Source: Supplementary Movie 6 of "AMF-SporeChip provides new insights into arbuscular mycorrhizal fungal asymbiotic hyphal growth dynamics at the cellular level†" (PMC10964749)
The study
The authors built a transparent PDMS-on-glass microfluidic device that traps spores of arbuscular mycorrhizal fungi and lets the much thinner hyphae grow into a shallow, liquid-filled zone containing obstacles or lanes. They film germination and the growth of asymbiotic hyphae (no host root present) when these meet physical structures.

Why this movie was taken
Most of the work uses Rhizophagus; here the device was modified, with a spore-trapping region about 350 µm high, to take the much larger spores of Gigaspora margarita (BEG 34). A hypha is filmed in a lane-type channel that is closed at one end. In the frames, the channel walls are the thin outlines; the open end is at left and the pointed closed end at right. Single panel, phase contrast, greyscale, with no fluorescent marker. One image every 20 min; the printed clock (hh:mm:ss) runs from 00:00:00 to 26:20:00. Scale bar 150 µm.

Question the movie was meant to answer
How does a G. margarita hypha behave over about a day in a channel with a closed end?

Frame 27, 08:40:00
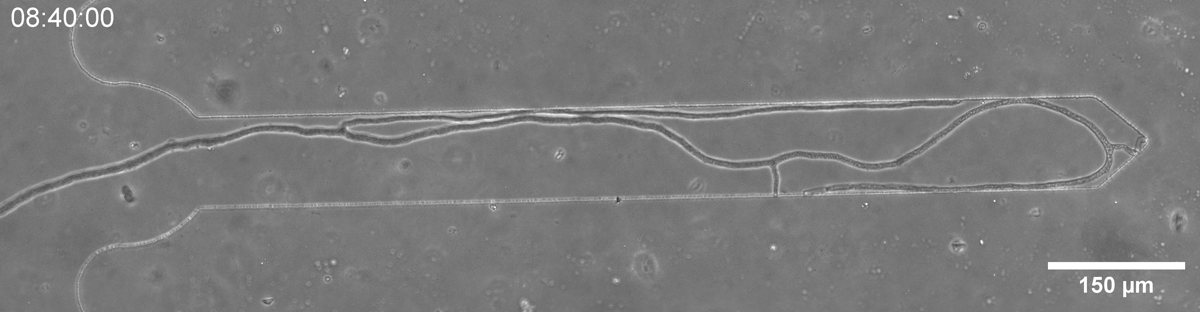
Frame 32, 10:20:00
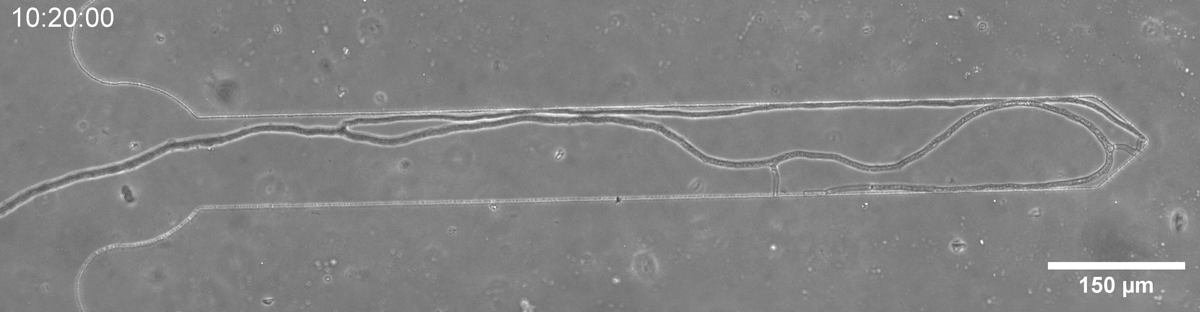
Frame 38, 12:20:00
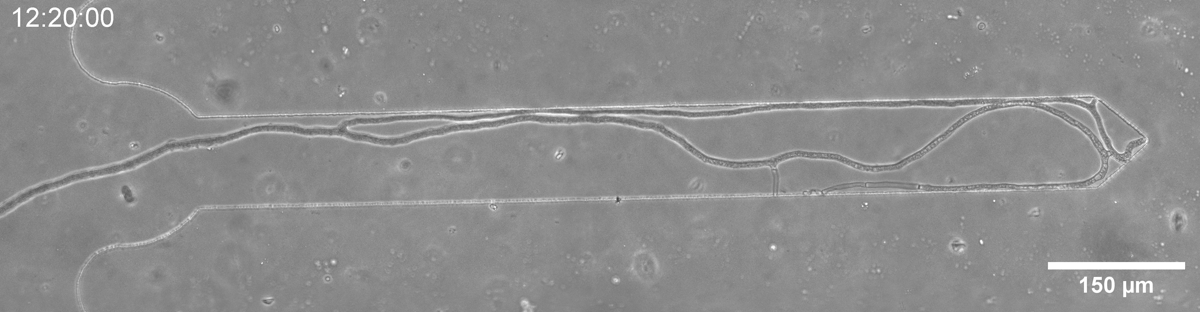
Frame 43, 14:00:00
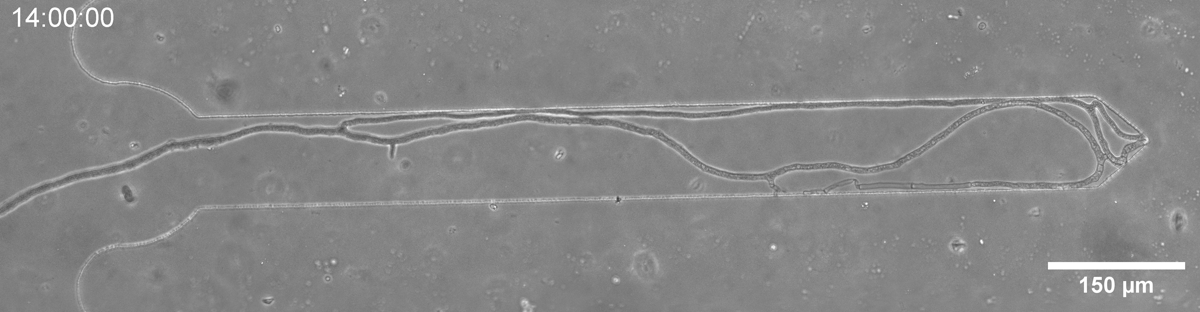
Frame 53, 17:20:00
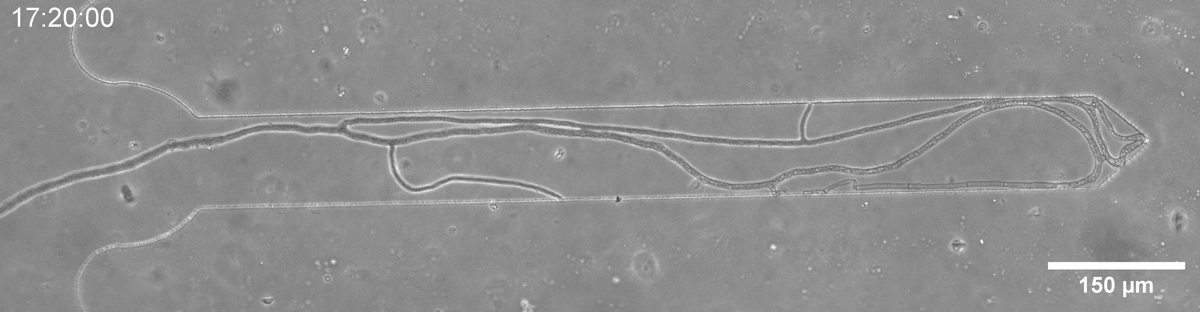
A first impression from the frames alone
Pinned laterals act as jacks that lift their own parent hypha, which springs back when the emptied prop folds. The frames show a lateral facing the wall with its tip pinned while the parent rises about 25 µm (from 07:00). The parent then drops about 15 µm when the pale prop folds (13:20-13:40). The entrance branch repeats this: about 40 µm of lift from 16:00 and a recoil of about 20 µm at 21:40-22:00. Tip growth is known to push on obstacles. Here the fungus loads its own mature wall elastically for hours and releases it, so the movie contains a natural force gauge. The link to turgor in the prop is inference.

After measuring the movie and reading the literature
Side branches prop up parent hypha, then fold
In one filmed colony of a soil fungus in a dead-end channel, two side branches jammed against the wall and pushed their own parent thread about 30 µm aside, held it for hours even after being emptied and walled off, and in the same 20 minutes that each one folded the thread moved about halfway back.

What cannot be tested comes first. Nobody cut a prop, frames are 20 min apart, and wall stiffness and turgor are unmeasured, so cause is inferred throughout. The events are few: three pushes and two releases in one Gigaspora margarita colony.

A hypha entered a dead-end lane, turned back along the wall and put out laterals. In 3 of 3 cases where I followed a lateral emerging against a nearby wall, its tip stayed there while it lengthened and the parent was what moved: 13, 29 and 37 µm. A hypha at the inlet stayed fixed in all 80 frames. Overlays show a loaded-beam shape, with the largest shift at the prop.

The holding phase is the informative part. Both later laterals were emptied and sealed by a septum, by 10:20 and 19:40, yet the pale shells stood for about 3 h and 2 h more with the parent motionless. Each then folded, and within the same interval the parent moved back 14 µm and 18-21 µm, about half. The lateral that stayed filled and grew away showed no return to the end. So the first reader is right about push, plateau and return, but turgor in the prop is not what holds the load; an empty wall can.

Several measurements cut against a clean spring. Only half the displacement returned. The lower parent was later pressed nearer the wall and did not rise when that push ended, so some deformation lasted or the parent was blocked. A hypha at the far end also shifted during the first release, and the field jumped during the second. Order of fold and return is unresolved in both. Emptied hyphae elsewhere kink too, so the shell may simply fail with age; a rough, assumption-laden ratio agrees.

Outside this movie, s015 repeats the push for a Rhizophagus main hypha; the emptied prop and return appear in 0 of 5 movies, which offered no comparable geometry in the frames sampled.

The paper reports pushing-away for Rhizophagus, and Fig. 4b shows the lifted parent without comment; supplement s009 has nothing on it. The nearest opened paper describes push-back, buckling and partial release of Candida filaments in PDMS. What remains is an emptied lateral acting as a strut for a living hypha: a modest new case of known mechanics. Cutting filled and emptied props under second-scale imaging would decide it.

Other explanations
1. Drift or focus (under 1%): registered out; control hypha fixed.

2. Flow moves the parent (about 4%): inlet hypha and long lower lateral do not shift at either release and displacement is centred on the prop. Against me: a far-end hypha shifted in frames 41-42.

3. Growth elsewhere moves the parent (about 5%): the movement starts as each lateral appears and peaks beside it. Pushes do couple, though: prop 2's push moved the lower parent again.

4. The parent moves first and crushes the prop (about 12%): fold and return fall in one 20 min interval in 2 of 2 cases, so order is unresolved. The parent stays filled and relaxes towards its earlier shape, which favours recoil.

5. Jolt as trigger: a 3.8 px field jump coincides with release 2, so it cannot be excluded there; none coincides with release 1, and other jumps released nothing. A trigger would not change the stored-load reading.

6. Empty hyphae crumple on their own and pull the parent: the emptied return hypha also kinks in frames 38-39, so spontaneous failure is plausible. The Z-fold looks like compression, but pulling is not excluded.

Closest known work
Nearest overall: PMC7488538 (opened, passages). C. albicans in PDMS: blastospores are pushed back against the chamber wall, filaments buckle, shape change by buckling is expected to be largely reversed when force is removed, and partial release is seen on entering a well. Left as new here: the load is carried by an emptied, septum-sealed lateral, and a different, living hypha returns when that lateral folds.

PMC10964749 (source, opened, passages): pushing-away by continued growth in R. irregularis; no lateral strut or return.

PMC8163874 (opened, passages): tip force in Soil Chips breaks chip bonding; no propping in the passages.

PMC11563782 (opened, passages): hyphae treated as elastic beams bent by flow; no self-loading.

PMC3098242 (opened, passages): U. maydis leaves empty collapsed hyphae behind retraction septa; no mechanical role.

Eight searches of openly licensed papers only; absence from print is not established.

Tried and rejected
Regional phase correlation was dominated by the fixed wall and missed the visible branch return at frames 66-67; columns and overlays were used instead. Prop 2 profiles in a check missed the prop; repeated in a check. Column tracks of the lower parent after frame 54 at x=700-740 jumped to the arriving third hypha and are not used; the x=600 branch track is likewise rejected. Rejected as explanations: drift, turgor in the prop as the holding force, a jolt for release 1. No absolute force was estimated because wall modulus and thickness are unknown.

